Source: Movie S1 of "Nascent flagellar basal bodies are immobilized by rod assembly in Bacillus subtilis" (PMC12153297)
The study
The authors use fluorescence microscopy and single-particle tracking in live B. subtilis, a rod-shaped bacterium with about 25 flagellar basal bodies per cell, to study how basal bodies behave and come to be positioned along the cell.

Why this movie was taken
It is the baseline recording of the wild-type reporter strain (DK1906), in which the native fliM gene is deleted and replaced by fliM-GFP at another site. FliM is a protein of the cytoplasmic C-ring, so each fluorescent punctum (white on black) reports a basal body. There is no membrane stain. Log-phase cells were placed on a 1% agarose pad and imaged by TIRF, which shows only the plane nearest the coverslip. Single panel, one image every 250 ms for 1 min (241 frames, meant for playback at 60 frames per second). No clock is printed. Scale bar 2 µm. A white arrow added by the authors points out one punctum.

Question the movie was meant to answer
How do the FliM-GFP puncta behave over one minute, including the one at the arrow?

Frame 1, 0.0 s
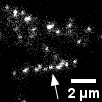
These *B. subtilis* cells carry flagellar basal bodies spread along the cell body, and FliM-GFP marks the C-ring, the cytoplasmic rotor and switch that sets the direction of rotation. The C-ring hangs beneath the FliF ring in the membrane; in a mature flagellum, a rod continues outward through the thick peptidoglycan to the hook and filament. A basal body whose rod spans the wall should be held in place, whereas one not yet anchored could in principle diffuse in the membrane. In *B. subtilis*, FlhF and FlhG are known to influence where basal bodies lie. Sampling every 250 ms for a minute tests whether each one stays put, wanders, appears or vanishes.

At the start, FliM is already assembled into many discrete puncta. About ten line up over nearly 5 µm in the cell, or pair of cells, above the arrow, and the indicated one sits mid-row beside a brighter, partly merged group. Such bright patches are probably neighbouring basal bodies too close to resolve. The faint haze between puncta is probably unassembled FliM-GFP plus out-of-focus basal bodies. TIRF reports only the coverslip-facing side, so these counts fall short of the whole-cell total. One frame cannot separate anchored from mobile basal bodies.

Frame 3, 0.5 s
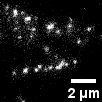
Over this first half second the basal bodies essentially hold their places. The indicated one stays between its dimmer neighbour and the merged group, and the other FliM-GFP puncta in that row keep their order and spacing to within roughly 0.1 µm. A free cytoplasmic protein would cross much of the cell in this time, so FliM in these puncta is evidently bound into large assemblies.

That rules out fast wandering, but it does not yet prove anchoring through the peptidoglycan. A complex drifting in the membrane at about 0.01 µm²/s would typically move only 0.1 to 0.15 µm in this time, close to what can be seen here by eye. The changes in brightness and outline, including those within the merged group, are no larger than frame-to-frame noise, so they are not evidence of subunits exchanging or of basal bodies assembling.

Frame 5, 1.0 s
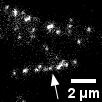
Nearly all basal bodies are still holding position after a full second: isolated FliM-GFP puncta in this row and in the neighbouring cells keep their places to within 0.02 to 0.03 µm, so the restraint is shared by many complexes. At 0.01 µm²/s, basal bodies would typically have moved about 0.2 µm in the membrane plane by now. Such small steps across so many of them make that much mobility unlikely for most, though slower drift or confinement within a small patch remains possible.

The indicated basal body is less quiet. It now lies roughly 0.07 to 0.1 µm from its starting place, mostly along the cell and away from the merged group, several times the scatter of its fixed neighbours. Much of the wider gap between them is this shift; the group's near end also looks slightly trimmed, probably from fluctuating signal of unresolved neighbours, and no complex can be followed leaving. Stillness of the others fits rods already lodged in the peptidoglycan, but FliM-GFP does not report the rod, so anchoring remains an inference.

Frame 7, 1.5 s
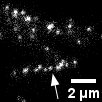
Most basal bodies remain held in place, and the half second adds no appearance or loss that can be trusted. The indicated one is still on the far side of its starting place from the merged group, by about 0.05 µm, between its dimmer neighbour and the group. The group's near end, which looked trimmed at 1.0 s, reaches back toward it again, supporting the view that no complex had left the group.

What does vary is the FliM-GFP signal from individual basal bodies. One in the right-hand neighbouring cell dims and recovers within two frames without moving, the outermost one in the arrowed row fades, and a faint one in the upper-left cell brightens. In *E. coli*, FliM exchanges between motor and pool over tens of seconds, so dimming and recovery this fast is more likely photon noise, GFP blinking or small changes in depth within the TIRF field than C-ring turnover. The brightening one needs more frames before recruitment is considered.

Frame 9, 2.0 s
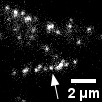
Most basal bodies stay in place through two seconds, and the one candidate for growth fails the test: the faint complex in the upper-left cell that brightened at 1.5 s has dimmed again at the same spot, so its FliM-GFP peak was a fluctuation, not lasting recruitment of FliM. An isolated basal body in the right-hand cell again blurs and recovers without relocating, which also fits detection noise or blinking better than disassembly and rebuilding of a C-ring.

The indicated basal body looks brighter and more compact, and it has slipped back about 0.07 µm along the cell toward the merged group, reversing its earlier shift. Fixed neighbours scatter by only about 0.015 µm per frame, so this is probably a real, small excursion of a loosely held complex. At 0.01 µm²/s, complexes would typically be nearly 0.3 µm from their starting points by now, making restraint of most of them more convincing.

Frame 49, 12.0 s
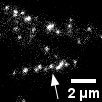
The indicated basal body has moved while its neighbours have not. Between about 3 and 4 s it shifted 0.1 µm across the cell, toward the side facing the neighbouring cells, and it has stayed near the new position since, apart from a brief excursion of about 0.05 µm near 8.5 s. The step is about seven times the scatter of fixed FliM-GFP puncta, so it is not localization error. A small jump followed by a long stay suggests a complex that is held only intermittently, without travel along the cell.

Most other basal bodies remain at their original sites. Isolated complexes in this row and the neighbouring cells stay within about 0.02 µm once a slight drift shared by the whole field is allowed for, whereas diffusion at 0.01 µm²/s would typically have carried them about 0.6 µm. That holds their free diffusion below roughly 10⁻⁵ µm²/s. Insertion of the rod through the peptidoglycan is the probable restraint, although tight confinement would look similar. The brighter parts of the merged group also keep their places.

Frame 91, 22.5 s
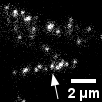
The indicated basal body keeps making small shifts while the rest stay fixed. It slipped about 0.05 µm along the cell and back near 15 s, moved about 0.05 µm further across the cell from 16 to 19 s and returned, and then from about 19.5 s shifted nearly 0.1 µm along the cell toward the merged group, where it now lies. Reversals in both directions are unlike steady transport and fit a complex wandering within a small patch and being caught at several places in it.

Isolated FliM-GFP puncta in all the cells remain within about 0.02 µm of their 12.0 s sites, apart from the drift they share, so free diffusion of most complexes stays below about 10⁻⁵ µm²/s. That is very slow even for a large membrane assembly, so a link to the peptidoglycan, probably the rod, is more likely than membrane drag alone, though tight confinement is not excluded. The merged group now separates into at least two maxima, supporting several closely spaced basal bodies, but its outline changes from frame to frame and none visibly leaves.

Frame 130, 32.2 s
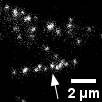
The indicated basal body has been at rest for these 10 s, after its shift toward the merged group finished just after 22.5 s. It scatters by only 0.01 to 0.015 µm along and across the cell, no more than its fixed neighbours do. A complex that moved earlier can therefore become as still as an anchored one, so ten seconds of stillness alone does not show that a rod has crossed the wall.

The other isolated FliM-GFP puncta show no net movement relative to one another. The outermost complexes of the row stay 4.92 µm apart to within about 0.01 µm, whereas a row this long doubling every 20 to 30 min should have lengthened 0.06 to 0.09 µm since the start, so the wall between them has hardly elongated on the pad. The dimmest complex, just above the merged group, nearly fades into the haze and returns at the same place, more consistent with weak signal than with disassembly. The merged group looks dimmer, and the haze has faded too, as expected from GFP bleaching. No basal body can be seen leaving.

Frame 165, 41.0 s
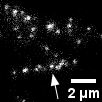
The indicated basal body ends its long rest with a small slip: from about 34 s it loosens, and by 41.0 s it lies about 0.05 µm back along the cell, away from the merged group. The other basal bodies keep their arrangement for another 9 s, with no relocation, loss or arrival that outlasts the frame-to-frame flicker. Over the 29 s since 12.0 s their free diffusion stays below a few 10⁻⁶ µm²/s. Such stillness does not mean idle motors: a C-ring about 45 nm across could spin in place without its punctum moving.

The lack of new basal bodies is unsurprising. Even at full growth, adding about 25 per 20 to 30 min generation needs only about one per minute per cell, and TIRF misses many of those sites. The indicated one's dim neighbour flickers on the spot. Fading is more lasting at the far end of the merged group and beyond it, where complexes have lost a fifth to a third of their FliM-GFP signal while staying in place. Bleaching contributes, and that end may also be lifting slightly in the TIRF field, since complexes at the opposite end of the row have faded less.

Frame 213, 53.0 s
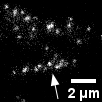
The indicated basal body makes its largest move of the movie so far, about 0.23 µm from its 41.0 s site. It first slips a few hundredths of a micrometre along the cell, then travels about 0.15 µm across it between 44 and 48 s, at roughly 0.04 µm/s, pauses, and near 52 s hops a further 0.06 to 0.08 µm along the cell away from the merged group. Its neighbours hold within about 0.02 µm, so the whole cell has not moved. One compact FliM-GFP punctum passes through the intermediate positions while the old site darkens, so this is one complex moving and not a neighbour brightening as another dims.

This complex is probably not locked by a rod through the peptidoglycan. It may be an immature basal body, or one in a loose or intermittent wall attachment. If the 12 s displacement were free diffusion, it would imply roughly 10⁻³ µm²/s, hundreds of times above the ceiling for the fixed majority. Its earlier rests and this burst fit changing attachment better than one constant rate.

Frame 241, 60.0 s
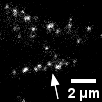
The indicated basal body remains near its new site: over the 7 s after 53.0 s it stays within about 0.06 µm, creeping slightly further across the cell, and it dims at 59.5 s and recovers on the spot. Free diffusion at 10⁻³ µm²/s would typically carry it about 0.17 µm, so renewed but incomplete restraint fits better than continuous wandering; it still jitters more than its neighbours. This argues for loose or intermittent attachment. No distinct FliM-GFP punctum returns at its 41.0 s site, as expected if the complex itself moved. It is also about a quarter dimmer than during its long rest, from bleaching and perhaps from lying slightly deeper on the curved cell side.

The other basal bodies end the minute in the same order and within about 0.02 to 0.03 µm of their earlier sites, apart from shared drift, which holds free diffusion since 12.0 s below roughly 2 × 10⁻⁶ µm²/s. Most are therefore probably anchored through the peptidoglycan, while at least this one, perhaps still lacking a wall-spanning rod, can shift locally. Whether rod assembly is what stops them cannot be told from FliM-GFP alone.

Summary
FliM-GFP marks the C-rings of basal bodies, which must span the peptidoglycan to become working flagella. Most basal bodies stayed put for the whole minute: from 0 to 60 s the row kept its order, and isolated complexes stayed within 0.02 to 0.03 µm of their sites, apart from a drift of about 0.06 µm shared by the whole field. This probably reflects rods anchored in the wall, which FliM-GFP cannot show.

The arrowed complex behaved differently throughout. It slipped up to 0.08 µm along the cell and back within the first 2 s, shifted about 0.1 µm across the cell between 3 and 4 s, made reversible shifts of about 0.05 µm near 8.5, 15 and 16 to 19 s, and moved nearly 0.1 µm along the cell between 19.5 and 23 s. It then rested until about 34 s, as still as its fixed neighbours, slipped back along the cell, moved about 0.15 µm across it between 44 and 48 s, and hopped 0.06 to 0.08 µm along it near 52 s. It stayed close to that place to the end. One compact punctum passed through the intermediate positions, so this is not a swap between neighbours.

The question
Most FliM-GFP puncta are stationary over one minute, while the arrowed one makes small, intermittent, partly reversible movements and ends about 0.23 µm from its 41.0 s position. The frames at 0.0, 12.0, 41.0 and 60.0 s show the fixed majority; 41.0 and 60.0 s, with the kymograph's 44 to 48 s segment, show the mover. Free diffusion of the fixed ones is below roughly 2 × 10⁻⁶ µm²/s. Of more than twenty puncta that could be followed, only this one moved, and the resolvable parts of the merged group also kept their places. Some puncta faded by up to about 40%, mainly at one end of the row, but they did not leave.

The movie does not show why the arrowed one moves. In the companion movies, some basal bodies in a rod mutant, soon after flagellar genes are switched on, and in an *flhG* mutant show excursions of about 0.3 to 0.5 µm. Other work now describes *B. subtilis* basal bodies as mobile until the growing rod finds a gap and crosses the wall (PMC13584718). Immaturity is therefore a plausible explanation here, but loose wall attachment is not excluded.

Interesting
1. The arrowed complex alternates rests with shifts, which one constant diffusion rate explains poorly. It could be an unanchored basal body repeatedly trapped in the membrane or by gaps in the wall. Its ten-second rest was as still as an anchored complex, so brief stillness is weak evidence of anchoring. I am confident of the rests and shifts, less of the cause. Tracking many complexes in rod-assembly mutants, or with a hook label, would test this.

2. Its 44 to 48 s shift runs mainly across the cell at roughly 0.04 µm/s. MreB filaments and wall-synthesis enzymes in *B. subtilis* move around the circumference at about the same speed, 37 ± 16 nm/s for MreB (PMC7468405), so coupling is conceivable. The reversals, the shifts along the cell and the lack of measurable elongation argue against steady transport. Confidence is low. Two-colour imaging with MreB, and blocking wall synthesis, would test it.

3. The ends of the arrowed row stayed 4.92 µm apart to within about 0.015 µm, although a growing row of that length should gain 0.11 to 0.17 µm in a minute. These cells had probably slowed or paused elongation on the pad, so the stillness was not tested against active growth. I am confident of the distance, not of the reason. Imaging for several minutes with a membrane stain would test it.

4. Some close neighbours, including a pair about 0.35 µm apart in the arrowed row, keep their spacing all minute. They may have been inserted near each other. I am confident of the persistence, not of its origin. Super-resolution imaging and spacing statistics in *flhF* and *flhG* mutants would show whether such pairs exceed chance.

